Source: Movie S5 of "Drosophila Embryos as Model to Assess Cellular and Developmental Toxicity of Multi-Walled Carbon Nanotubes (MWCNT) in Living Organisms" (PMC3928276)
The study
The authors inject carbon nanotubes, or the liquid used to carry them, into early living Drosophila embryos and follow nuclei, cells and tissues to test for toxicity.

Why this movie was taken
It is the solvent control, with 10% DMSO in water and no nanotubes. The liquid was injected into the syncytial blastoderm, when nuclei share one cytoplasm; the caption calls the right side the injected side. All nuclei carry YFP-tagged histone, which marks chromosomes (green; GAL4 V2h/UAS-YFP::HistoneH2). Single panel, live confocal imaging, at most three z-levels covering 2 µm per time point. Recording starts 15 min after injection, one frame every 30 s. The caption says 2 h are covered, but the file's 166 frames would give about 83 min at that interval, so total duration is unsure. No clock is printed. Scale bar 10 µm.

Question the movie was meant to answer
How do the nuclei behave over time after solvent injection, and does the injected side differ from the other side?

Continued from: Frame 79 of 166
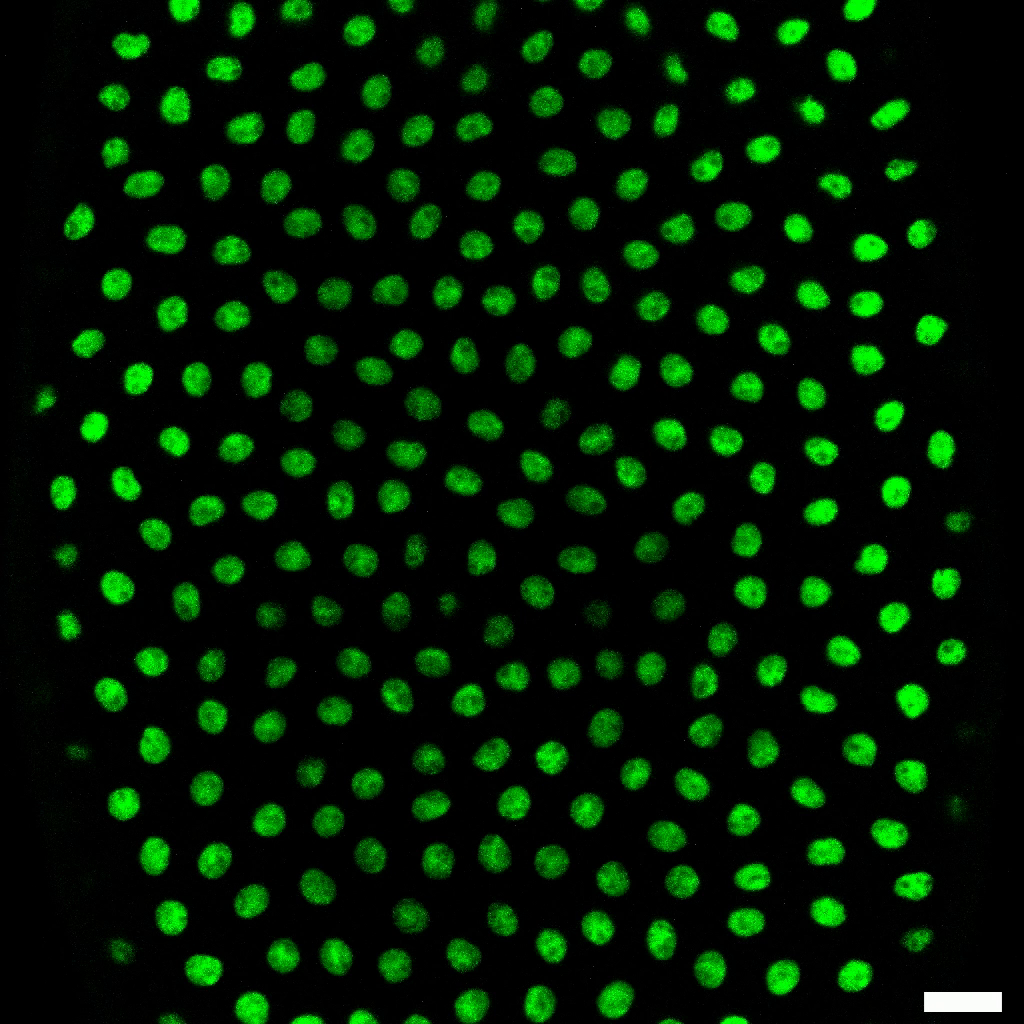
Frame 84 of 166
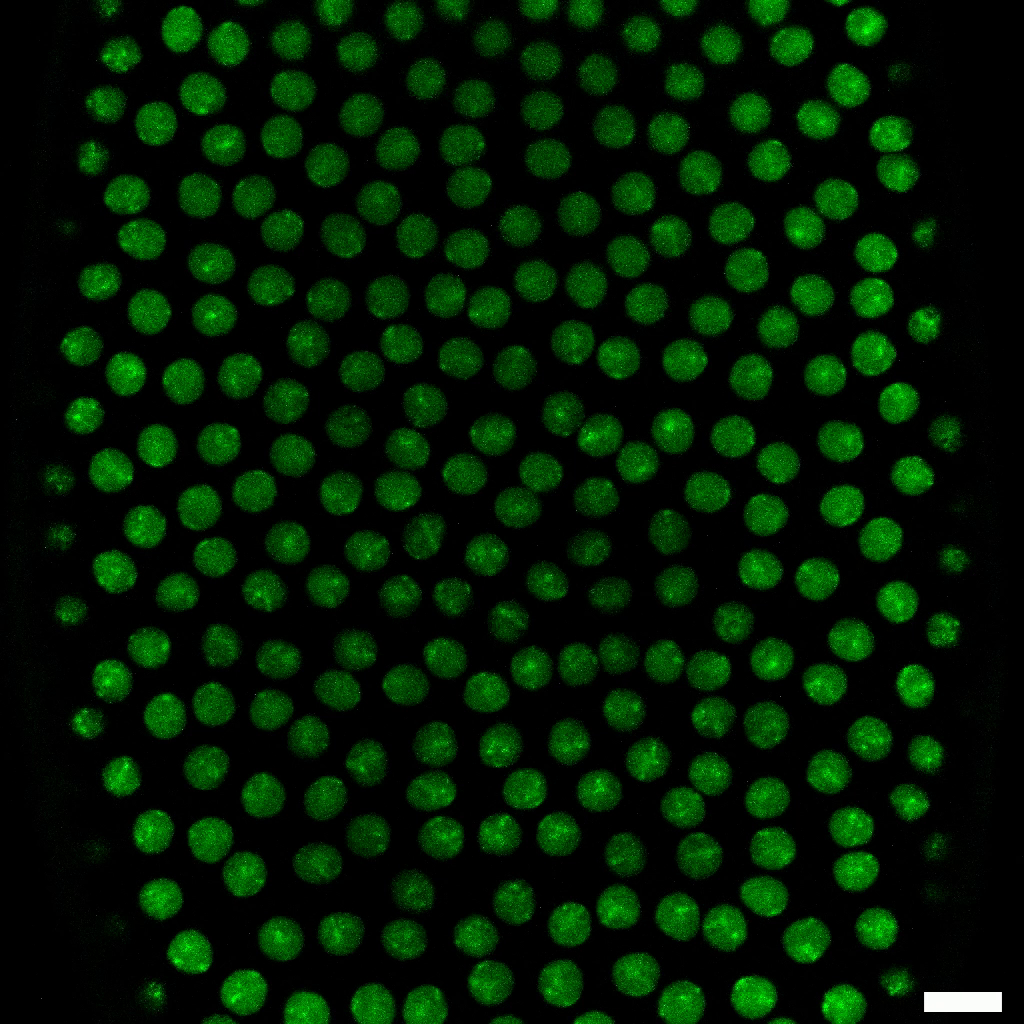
The nuclei have re-entered interphase, swelling from about 4.3 to 5.5 µm in about 2 min. Most growth and rounding comes in the first minute to 90 seconds, then slows, consistent with rapid import and chromatin decondensation. Histone-YFP dims and evens out first in the centre, then at the margins, so the mitotic-exit lag is nearly gone. DNA replication has probably begun.

The small, angular nuclei on the upper injected side are now round and match their neighbours in size, so they were lagging rather than visibly damaged. Most faint central nuclei also become complete discs, again favouring return to the imaged layer.

Small sharp foci now dot many nuclei on both sides. This early in interphase, compact satellite heterochromatin seems likelier than new condensation.

Both ends of the array converge by about 2–4 µm while parts of both margins move outward, and the lower end's earlier shift reverses. This fits elastic post-mitotic return, rather than rigid drift.

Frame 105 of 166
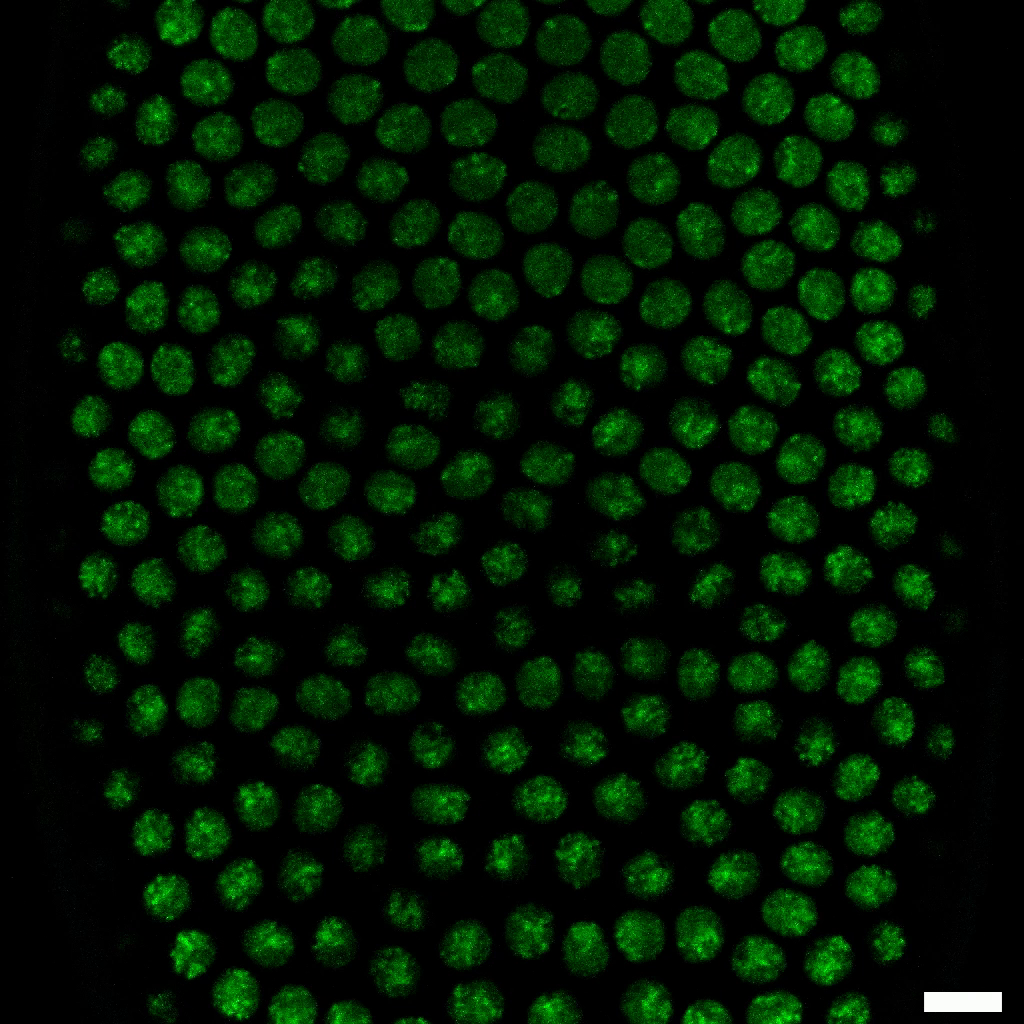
The nuclei have finished a long interphase and are entering another prophase, probably of cycle 13. Over about 5 min they swell modestly, from about 5.5 to 6 µm and most in the upper centre, and the sharp foci fade until histone-YFP is nearly even. Disappearing rather than thickening, those foci were not early condensation; they fit satellite heterochromatin, which in other cycle-13 embryos loosens as it replicates late (PMC5963817). Fine grains then appear and, in the last 2 min, coarsen into clumps as chromosomes compact. Remaining haze suggests largely intact envelopes.

Clear prophase comes about 13.5 min after the last anaphase onset, versus roughly 7.5 min two cycles ago, consistent with slower replication and Chk1 restraint on Cdk1.

Entry is again graded, but in a new order: lower-central nuclei are clumped, while upper-central nuclei remain large and smooth. Nuclei at both margins look clumped too, but there the embryo curves away and a tangential cut exaggerates texture, so their order is unclear. Lower injected-side nuclei are also condensing, arguing against a uniform side-wide delay. A few small, dim central nuclei condense too; being lower than the imaged layer or starting to sink both remain possible.

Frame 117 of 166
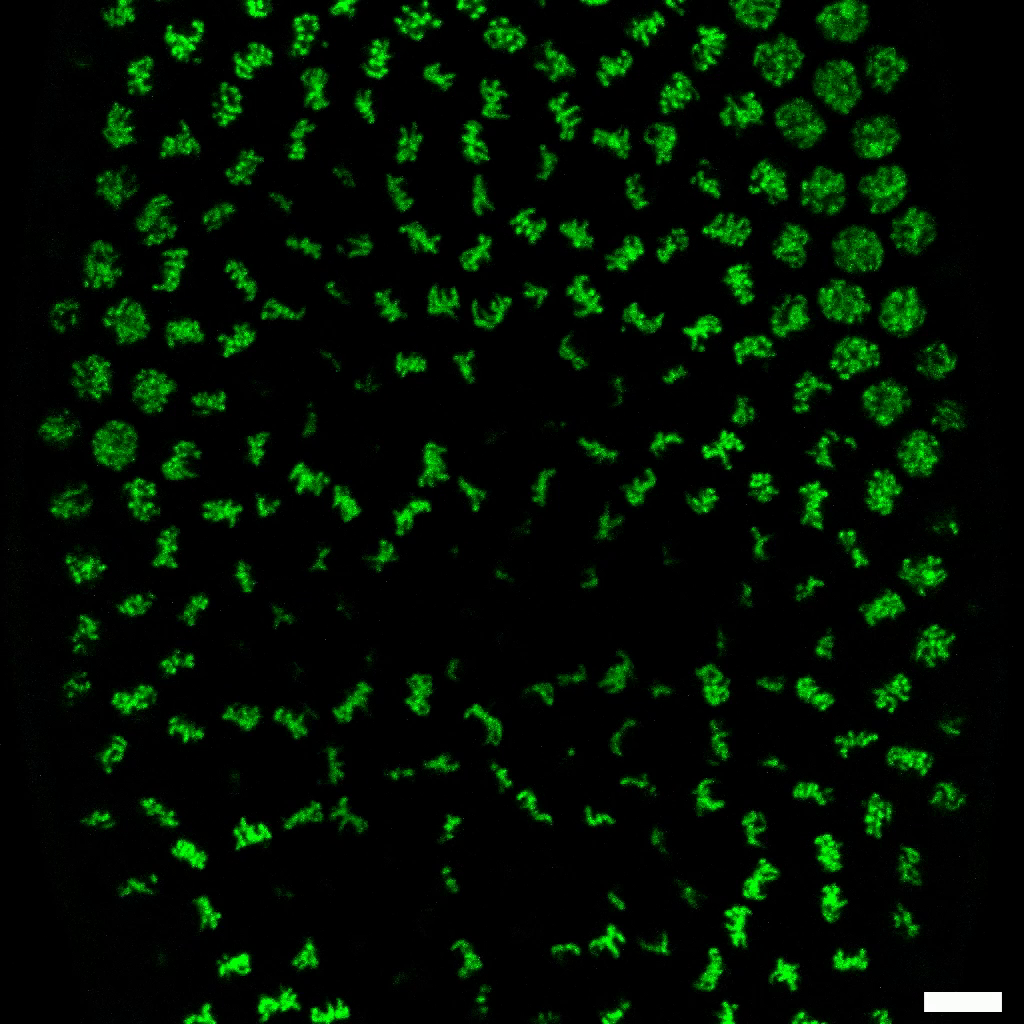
The nuclei leave prophase and assemble metaphase chromosomes in a wave that starts in the lower-central region. Condensation advances slowly for about 2 min. Lower-central chromosomes then lose their surrounding histone haze, and the same change reaches the upper centre, roughly 100 µm away, about 2 min later, then most of the margins within another minute or so. This fits envelope opening behind a travelling rise in Cdk1 activity. Many chromosome sets are now short bars; curved or ragged ones may still be congressing or lie tilted. None has clearly split, so the checkpoint probably still restrains APC/C.

The margins enter last, so their earlier clumps were not a lead. A larger group of late nuclei remains on the upper injected side than on the opposite margin, while lower injected-side nuclei have largely formed plates: a local delay or wave geometry, rather than a side-wide block.

Many central sets become faint fragments or vanish. Similar sets mostly returned last cycle, so depth change is likely; sinking remains possible.

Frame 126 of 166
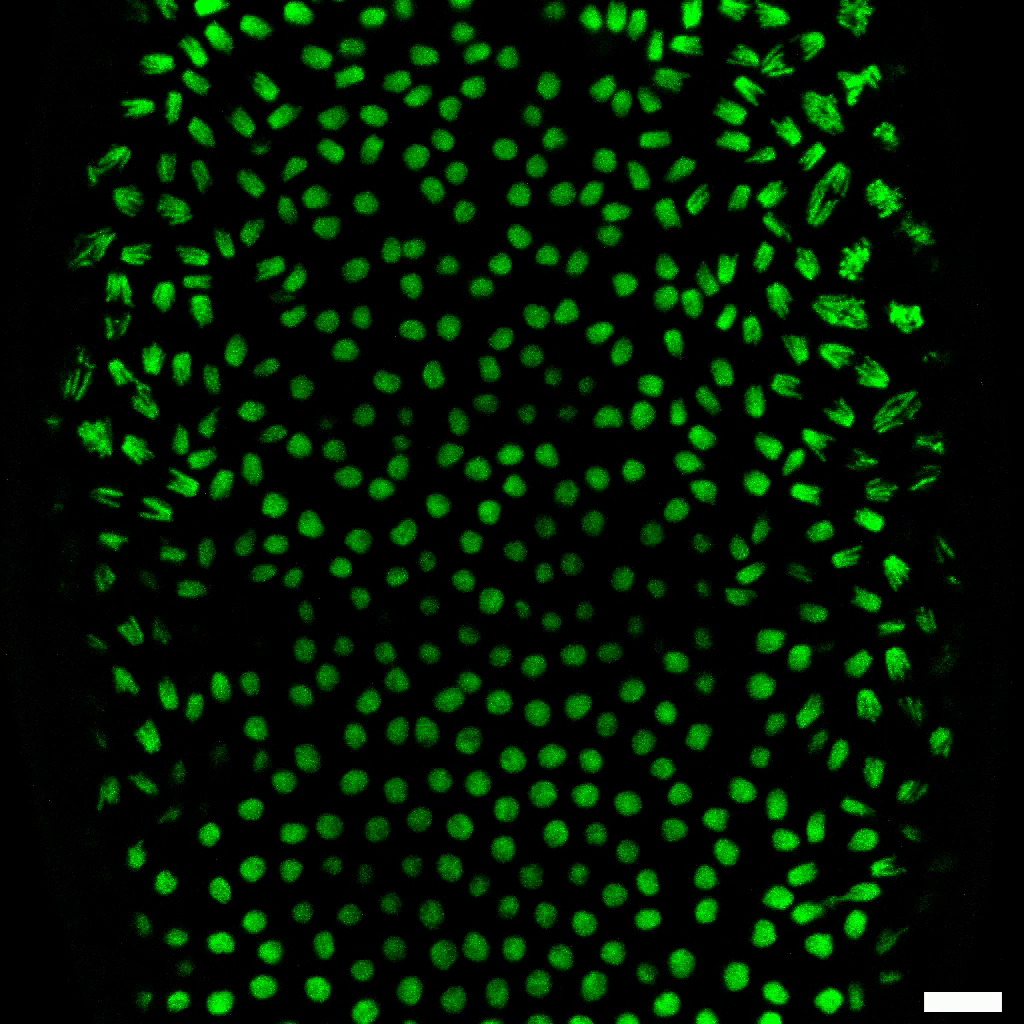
The embryo completes mitosis 13 across most of the field, as an anaphase wave behind the metaphase wave. Sisters split first in the lower centre, then in the upper centre about 100 µm away within about a minute, and margins follow about 2–3 min after the start. APC/C activation probably tracks the earlier Cdk1 rise. Anaphase begins about 19.5 min after the last, against 13.5 and 11 before, matching the slowdown toward cycle 14.

Central daughters retract their arms and become smooth ovals about 3 µm across, spaced 5–6 µm apart, with telophase ending. The faint central area refills with paired daughters, so most of its chromosomes had left the imaged layer rather than sunk permanently; a few stay dim.

Late injected-side nuclei proceed from prophase to plates and often anaphase, but several at the upper margin remain unsplit, while opposite nuclei are mostly separating. This is a short local delay, not a general block. One lower injected-side pair keeps a thin chromatin bridge, perhaps late-resolving arms or damaged chromosomes.

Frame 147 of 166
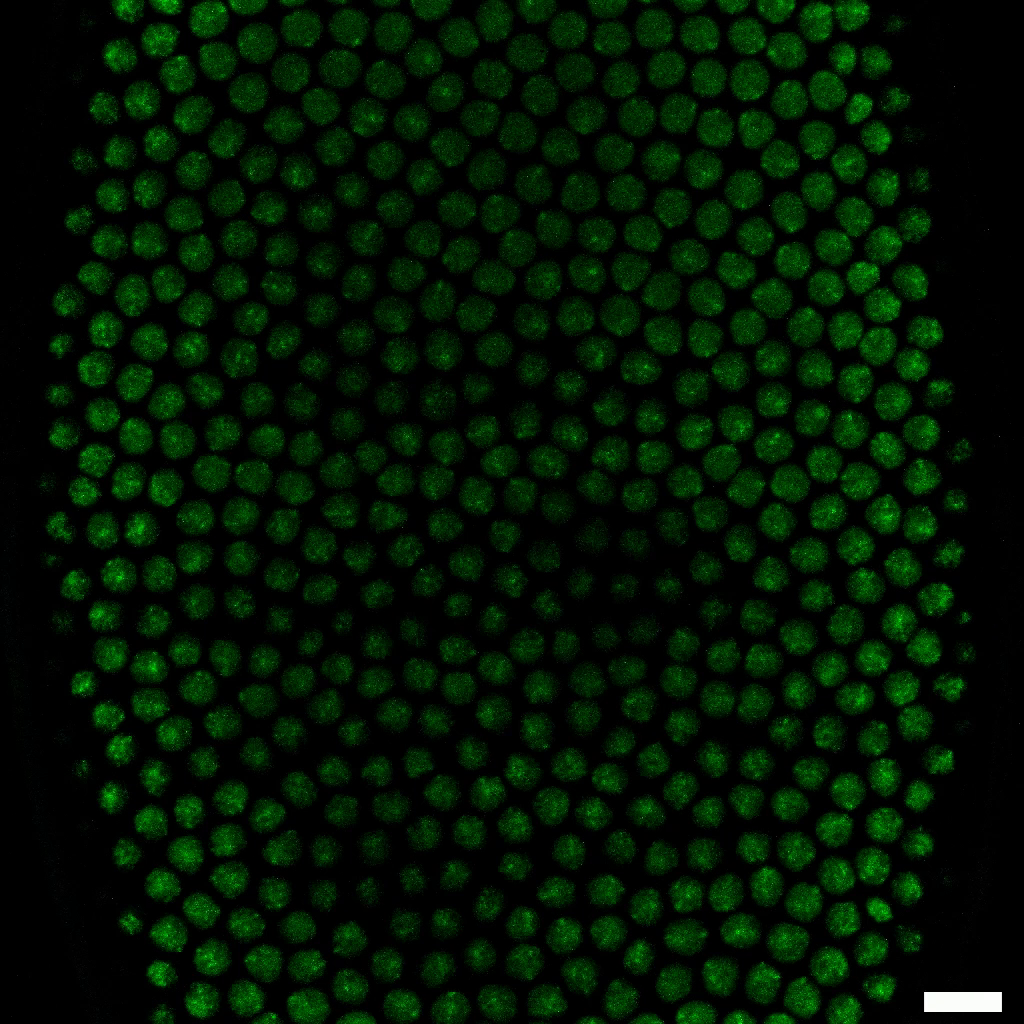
The embryo has completed mitosis 13 and settled into what is probably the long interphase of cycle 14. Within about 1.5 min, the delayed upper injected-side plates become compact daughters, so none was permanently arrested. Central nuclei swell first and injected-side ones follow by about 2 min, from 3 to about 4.3 µm; growth then nearly stops as decondensation and import slow.

Segregation is not clean everywhere on the injected side. The lower pair's bridge thins and breaks within about a minute. An upper pair stays joined by a chromatin strand for about 3 min, and at least one other daughter drags a tail, as expected if arms stayed entangled or broken. Some of these daughters remain small, and they are brighter than their neighbours by the end: possible damage.

The whole array surges about 4 µm along the embryo's long axis, then returns 2–4 µm over the next few minutes while spacing evens out to about 6 µm. Such collective movement follows anaphase in other embryos (PMC3813724), probably through cytoskeletal pushing and elastic return.

Over the last few minutes, small foci sharpen in many nuclei. Compact satellite heterochromatin, which in other embryos replicates late in this cycle (PMC5963817), is likelier than prophase. Cellularisation and zygotic transcription may be starting, but histone shows neither.

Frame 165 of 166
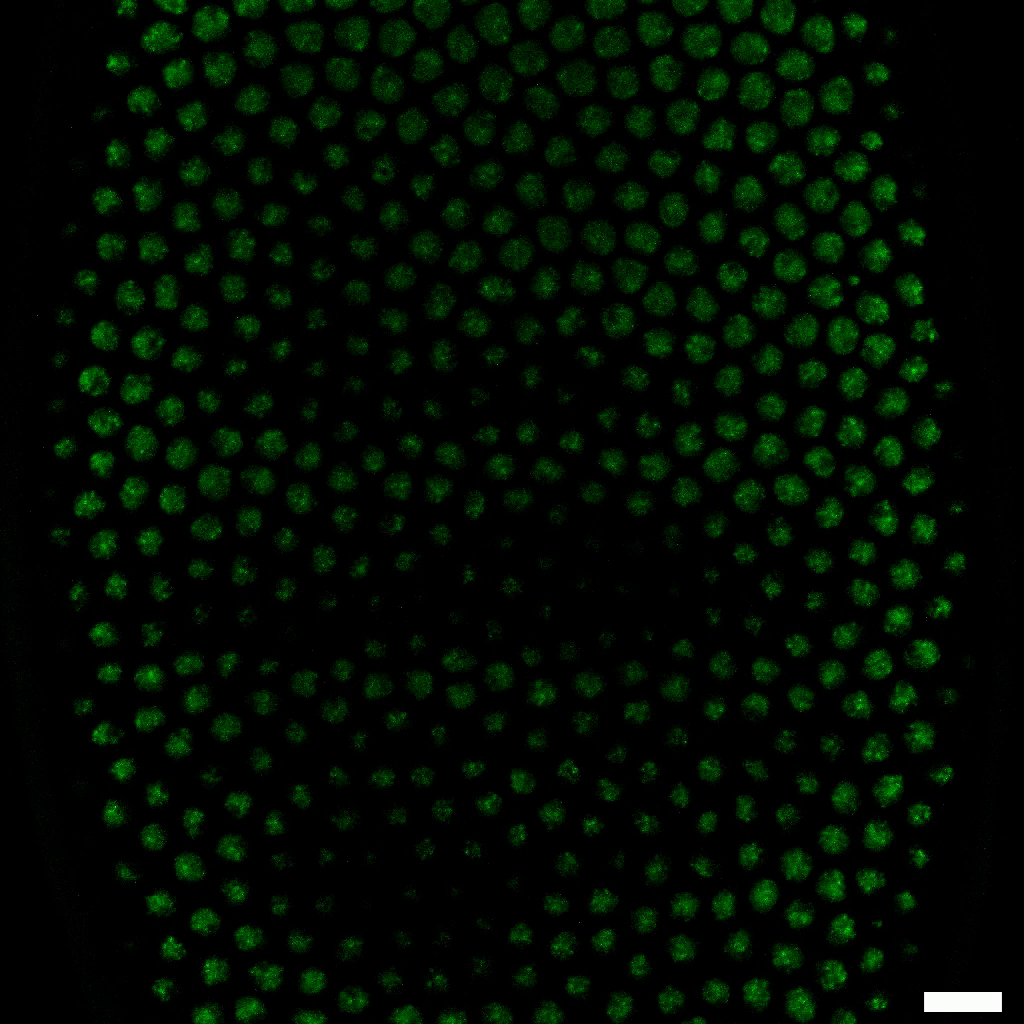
The embryo stays in interphase, with no prophase wave or metaphase plates about 19 min after the first central anaphase. Clear prophase took about 13.5 min last cycle, so this supports cycle 14, where other embryos destroy the Cdc25 phosphatase Twine, lower Cdk1 activity (PMC7162543) and cellularise.

Near the injected margin, four nuclei shrink among intact neighbours from about 4 µm to bright compact dots of 1–2 µm, and two vanish. Three descend from daughters that kept a chromatin strand or tail after mitosis 13, including one from the lower bridged pair, whose sister looks normal. The embryo is probably eliminating badly segregated nuclei by condensing them or dropping them inward; failed mitoses precede loss of cortical nuclei in heat-stressed embryos (PMC13197460). No such collapse is visible at the opposite margin.

Other nuclear profiles shrink gradually from about 4.3 to 3.9 µm and become lobed and patchy on both sides, while spacing hardly changes. Early-cycle-14 nuclei are known to lobulate and then elongate inward, which could contribute. Central nuclei fade to faint fragments, with a sudden field-wide drop in the last 30 s, so much of the shrinkage probably reflects depth relative to the thin imaged layer.

Solvent injection thus leaves visible cycling intact, with a few local losses beside the injected margin.

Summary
The syncytial embryo divides nuclei without making cells: Cdk1 cycles, travelling through shared cytoplasm, probably drive condensation, segregation and nuclear rebuilding. Histone-YFP shows four mitoses, probably cycles 10–13, with anaphase beginning at about 5.5, 16.5, 30 and 49.5 min of recording. Successive intervals lengthen from about 11 to 13.5 to 19.5 min. In other embryos, such slowing reflects later satellite replication and, in part, the replication checkpoint restraining Cdk1 (PMC5963817).

After each division, daughters decondense, swell and re-space, so the array grows from roughly 35 nuclei in view to 70, 125, 245 and 490. Early mitoses are nearly synchronous; the third and fourth pass as clear waves. After the fourth, nuclei remain in interphase until the end, about 69 min, without a renewed prophase wave, supporting entry into cycle 14. They then become lobed and smaller in profile, while many central ones leave the thin imaged layer. Cellularisation cannot be seen with this marker. Every sixth image repeats the one before it, so times here count only distinct images at 30 s each; the caption's 2 h remains unexplained. The cycle order and the ratio of the intervals are secure.

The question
The movie answers this partly. After solvent injection, nuclei on both sides condense, segregate and re-form through four cycles (frames 15, 42, 74–75 and 126), with similar spacing and size in each interphase (26, 50, 84, 147). No permanent mitotic arrest appears. The injected side differs in two ways. It lags briefly in cycle 12 (74–75) and, on its upper margin, in cycle 13 (117–126), where delayed plates split within about 1.5 min. And after mitosis 13 a few daughters there keep chromatin strands or tails, one for about 3 min; four nuclei near that margin then collapse to bright dots or vanish (147–165), three of them from such daughters. None collapses at the opposite margin.

The lag may be wave geometry: the nanotube-injected companion embryo (Movie S6) shows similar lengthening, about 10.5, 12.5 and 17 min, and the same late wave, starting in the lower centre and reaching the upper margins last. That embryo also loses several nuclei near its injected margin, and a few at the other, so a handful of losses is not specific to this solvent-only embryo. One embryo, without an uninjected comparison, cannot separate DMSO, wounding and normal variation.

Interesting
1. Mitotic order changes: margins lead slightly in the first two mitoses, the centre leads the third, and the lower centre the fourth. Local Cdk1 or Chk1 timing may reset each cycle, or embryo curvature and wounding may bias it. The later reordering is fairly certain, its cause not. A Cdk1 sensor in uninjected, water-injected and DMSO-injected embryos would test this.

2. Interphase nuclei get smaller as they multiply, reaching about 8.7, 8.2, 7.4, 6 and 4.3 µm in successive cycles. Measurements elsewhere show nuclear density limiting growth late in interphase (PMC5374399), so shared import factors or crowding are plausible. The trend is strong until depth changes late; the mechanism is a guess. Full-depth volumes, an import reporter and altered importin dosage could distinguish them.

3. The array surges a few micrometres along the embryo's long axis after divisions, then largely returns within minutes, clearest after the first and fourth. Collective 'breathing' after anaphase is known in other embryos (PMC3813724), with cytoplasmic flow and cortical elasticity as likely causes. Tracking nuclei with yolk and myosin markers, then inhibiting Rho kinase, would test it.

4. Badly segregated nuclei seem to be the ones lost, about 10–20 min after their anaphase. With four cases the link is suggestive. A DNA-damage reporter and full-depth imaging, with and without Chk2, would show whether they are damaged and dropped inward.

